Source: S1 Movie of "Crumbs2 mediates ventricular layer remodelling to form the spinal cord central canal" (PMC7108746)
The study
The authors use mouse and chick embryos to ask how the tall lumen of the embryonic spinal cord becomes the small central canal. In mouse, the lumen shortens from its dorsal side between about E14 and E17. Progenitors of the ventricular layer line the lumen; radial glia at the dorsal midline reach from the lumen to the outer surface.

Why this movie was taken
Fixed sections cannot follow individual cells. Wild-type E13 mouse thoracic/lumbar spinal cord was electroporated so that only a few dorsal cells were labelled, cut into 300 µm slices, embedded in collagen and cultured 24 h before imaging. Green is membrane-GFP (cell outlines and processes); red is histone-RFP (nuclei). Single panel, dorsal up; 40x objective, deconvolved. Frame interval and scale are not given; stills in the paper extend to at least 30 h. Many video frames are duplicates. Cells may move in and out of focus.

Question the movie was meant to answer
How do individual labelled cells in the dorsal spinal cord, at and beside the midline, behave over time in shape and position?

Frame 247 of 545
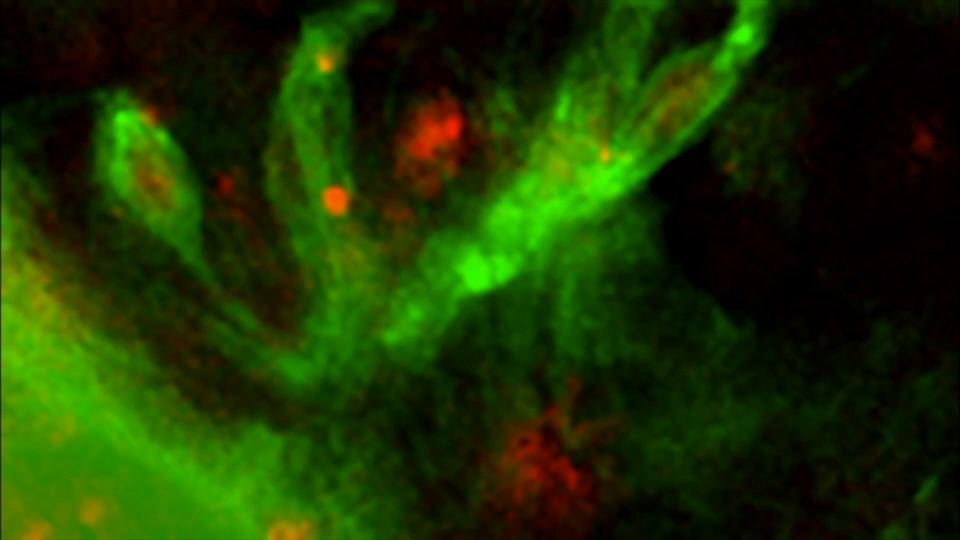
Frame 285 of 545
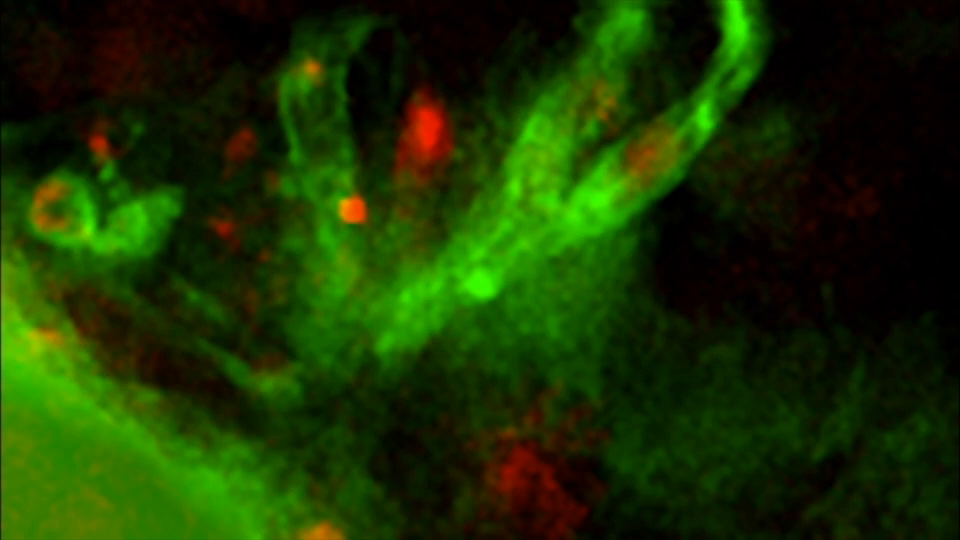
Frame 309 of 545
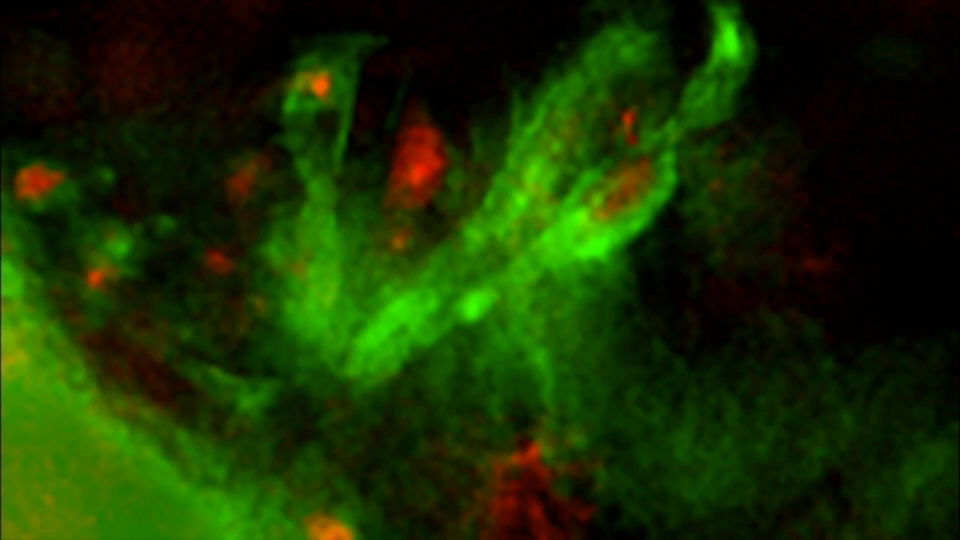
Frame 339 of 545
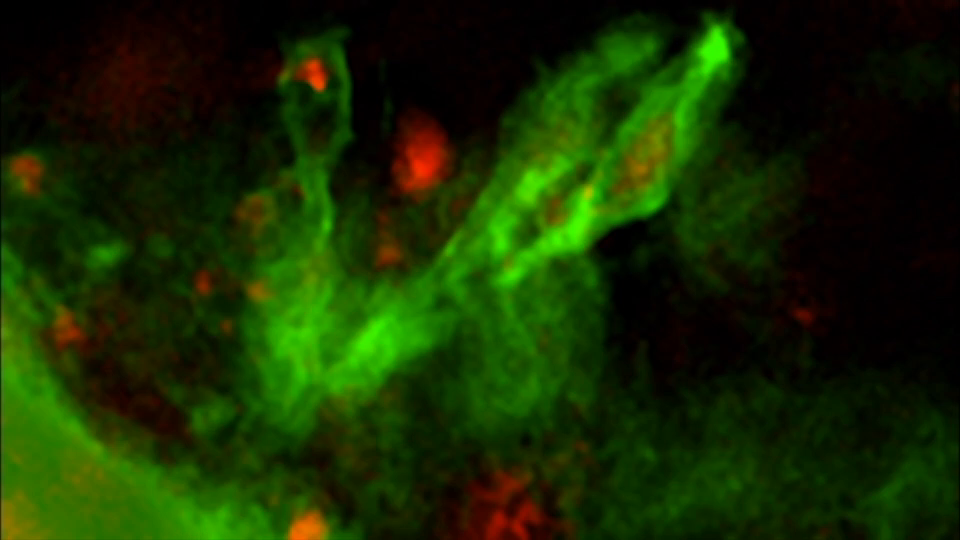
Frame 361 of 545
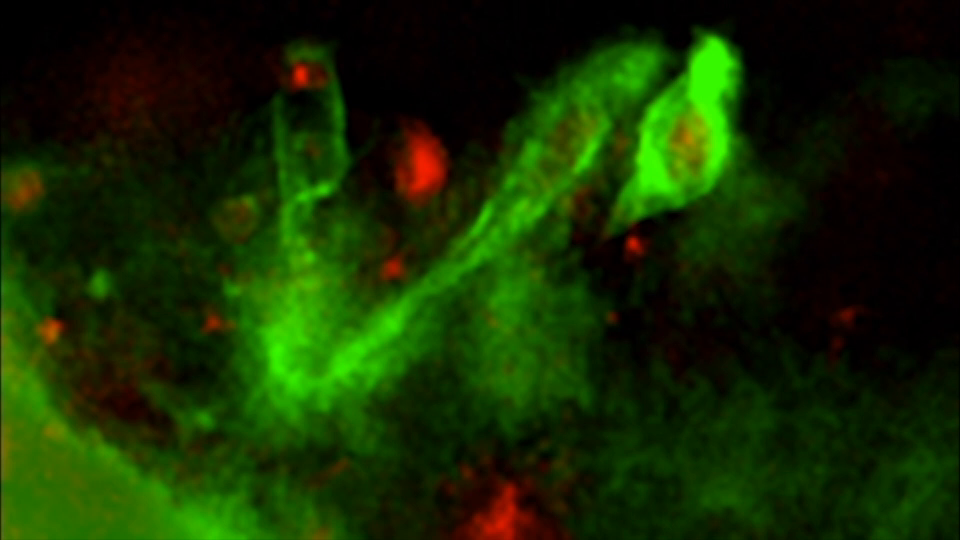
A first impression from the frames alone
Flanking cells lose their ventral connections one at a time while the midline process stays. Frames: ventral links are lost in sequence (about 247-285, 319-364 and 507-529), on both sides of the midline, and each soma then rounds or breaks up. The slender midline cell keeps its place and ventral process region throughout. Inference: the lateral wall may be dismantled cell by cell around a midline cell that holds on, with each release changing load or junctions for the next neighbour. The two losses on the same side run from the outermost cell inward. Three cells cannot establish a rule, and the lumen and junctions are unlabelled.

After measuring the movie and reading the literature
Three cells beside the midline break apart
In one slice of embryonic mouse spinal cord, 3 of 3 followed cells beside the midline lose their lower processes one after another, as the source paper reports, but each then rounds up and comes apart as dying cells usually do; no death marker was used, so the cause is untested.

The tests that would settle this reading, a death reporter, z-stacks and control slices, are not in these files, and Fig 7O-U and S12 Fig, which show mouse slices after longer culture, were not opened.

The first reader saw three cells beside the dorsal midline lose their ventral links in turn while a midline cell kept its own. The losses are real: 3 of 3 followed cells, left at about frames 247-285, right outer at 318-361 and club-shaped at 521-530. Along the two right-hand necks the membrane signal drops to local background (179 to 29 and 215 to 56); the left neck was too faint to measure. The source paper already reports this sequence. Fig 3A arrows these cells as delaminating around a midline radial glial cell that remains. The outer-to-inner order rests on two cells that cross.

What happens next is not shown in those stills. In 3 of 3, the cell rounds and comes apart. Only the right outer cell gives a clear change in its own nuclear label: red peak 155 to 252 with a compact ball left behind. The left cell fits. The club nucleus was too dim to follow, and its blob count stayed at 1-2, so its break-up rests on the images.

The midline cell is an uncertain comparison. Its outline stays near the midline, as the paper says. Its ventral end is lost in bright signal. Its nucleus clumps at 186-208 and is replaced by dots, some of which may be debris, and dim red remains visible late.

Counter-evidence matters. In chick S3, 2 of 2 released cells stay whole, and so does the one followed cell in mouse S4. So the break-up is confined, as far as I could follow, to S1. The segmentation does not separate the chick cell cleanly; the contrast is visual, and later death there is not excluded.

My reading is that these three cells most likely die (about 80%). Why is untested. Damage from culture, labelling or light is my first guess (about 55%), since few TUNEL or caspase-positive cells are reported in embryos at these ages. Release before death is possible, most clearly in the right outer cell. Nothing measured links one release to the next, so load transfer is untested and unsupported.

This does not overturn the paper's delamination model, which also rests on fixed junctions and chick imaging. It is a caution about counting these three cells as simple live delaminations. A caspase reporter with low-light controls would decide.

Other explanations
Probabilities overlap where noted.

1. Orderly live delamination round a stable midline cell, as the full account of these three cells: about 12%. For: sequence; junction loss in fixed tissue; 3 of 3 followed cells in S3 and S4 stay whole. Against: 3 of 3 in S1 come apart.

2. Live delamination first, death afterwards (within the 80%): about 30%. For: right outer cell released by about 351-361, blebs only from about 424. Against: left and club cells break up within a few unique images of release.

3. Each release changes load or junctions for the next neighbour: under 5%. Untested rather than refuted: no force, junction or lumen label, three cells, gaps of roughly 70-90 and 170-185 video frames.

4. Processes or cells only left the focal plane: about 6%. Against: the somata remain in view and change form. Focus does limit the left neck and the midline endfoot.

5. Developmental death that helps collapse (within the 80%): about 8%. Against: TUNEL and caspase results in embryos.

6. Red dots in the midline outline are debris from elsewhere: about 40% for the large dot that appears suddenly at 211 beside the cell. Against, for the cell as a whole: its own nucleus was already clumping at 186-208. That the midline nucleus truly breaks down: about 60%.

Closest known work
Nearest: PMC7108746 (opened; the source). Same cells, same sequence, same retained midline cell, read as delamination. What is left beyond it: the break-up of 3 of 3 cells and the changing midline nucleus, both unmarked and from one slice.

PMC6956438 (opened by keyword; its Fig S1 not viewed): ventricular layer attrition in mouse; few TUNEL or active caspase-3 cells at E12.5-E18.5, so apoptosis is said not to contribute. Same process in fixed embryos; it speaks against reading the break-up as normal development.

PMC8395932 (opened by keyword): review restating stepwise delamination.

Seen in search only, not opened: PMC3567028 (roof plate stretching, zebrafish), PMC5653239 (neuronal delamination by abscission).

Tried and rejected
- Duplicate or spliced frames: threefold repeats only.
- GFP bleaching or gain drift: no steady fall; but the rounded right cell is locally saturated, so its brightness is not quantitative.
- Left neck profile: background throughout, even when the process is visible; not used.
- Right-cell boxes before frame 340 merge with the club cell; ignored. Its late blob counts (up to 7) may include neighbours and are not used.
- Blob count as a test of break-up: fails on the club cell, whose break-up is visible, and overlaps with the chick cell; dropped as a discriminator.
- The nearby nucleus as a fixed landmark: it moves and shrinks itself.
- Hours: the paper's labels (12 s = 24 h, 18 s = 30 h) do not scale linearly, so I use frames.
- Literature searches for filmed death of neuroepithelial cells gave no direct precedent among the hits.

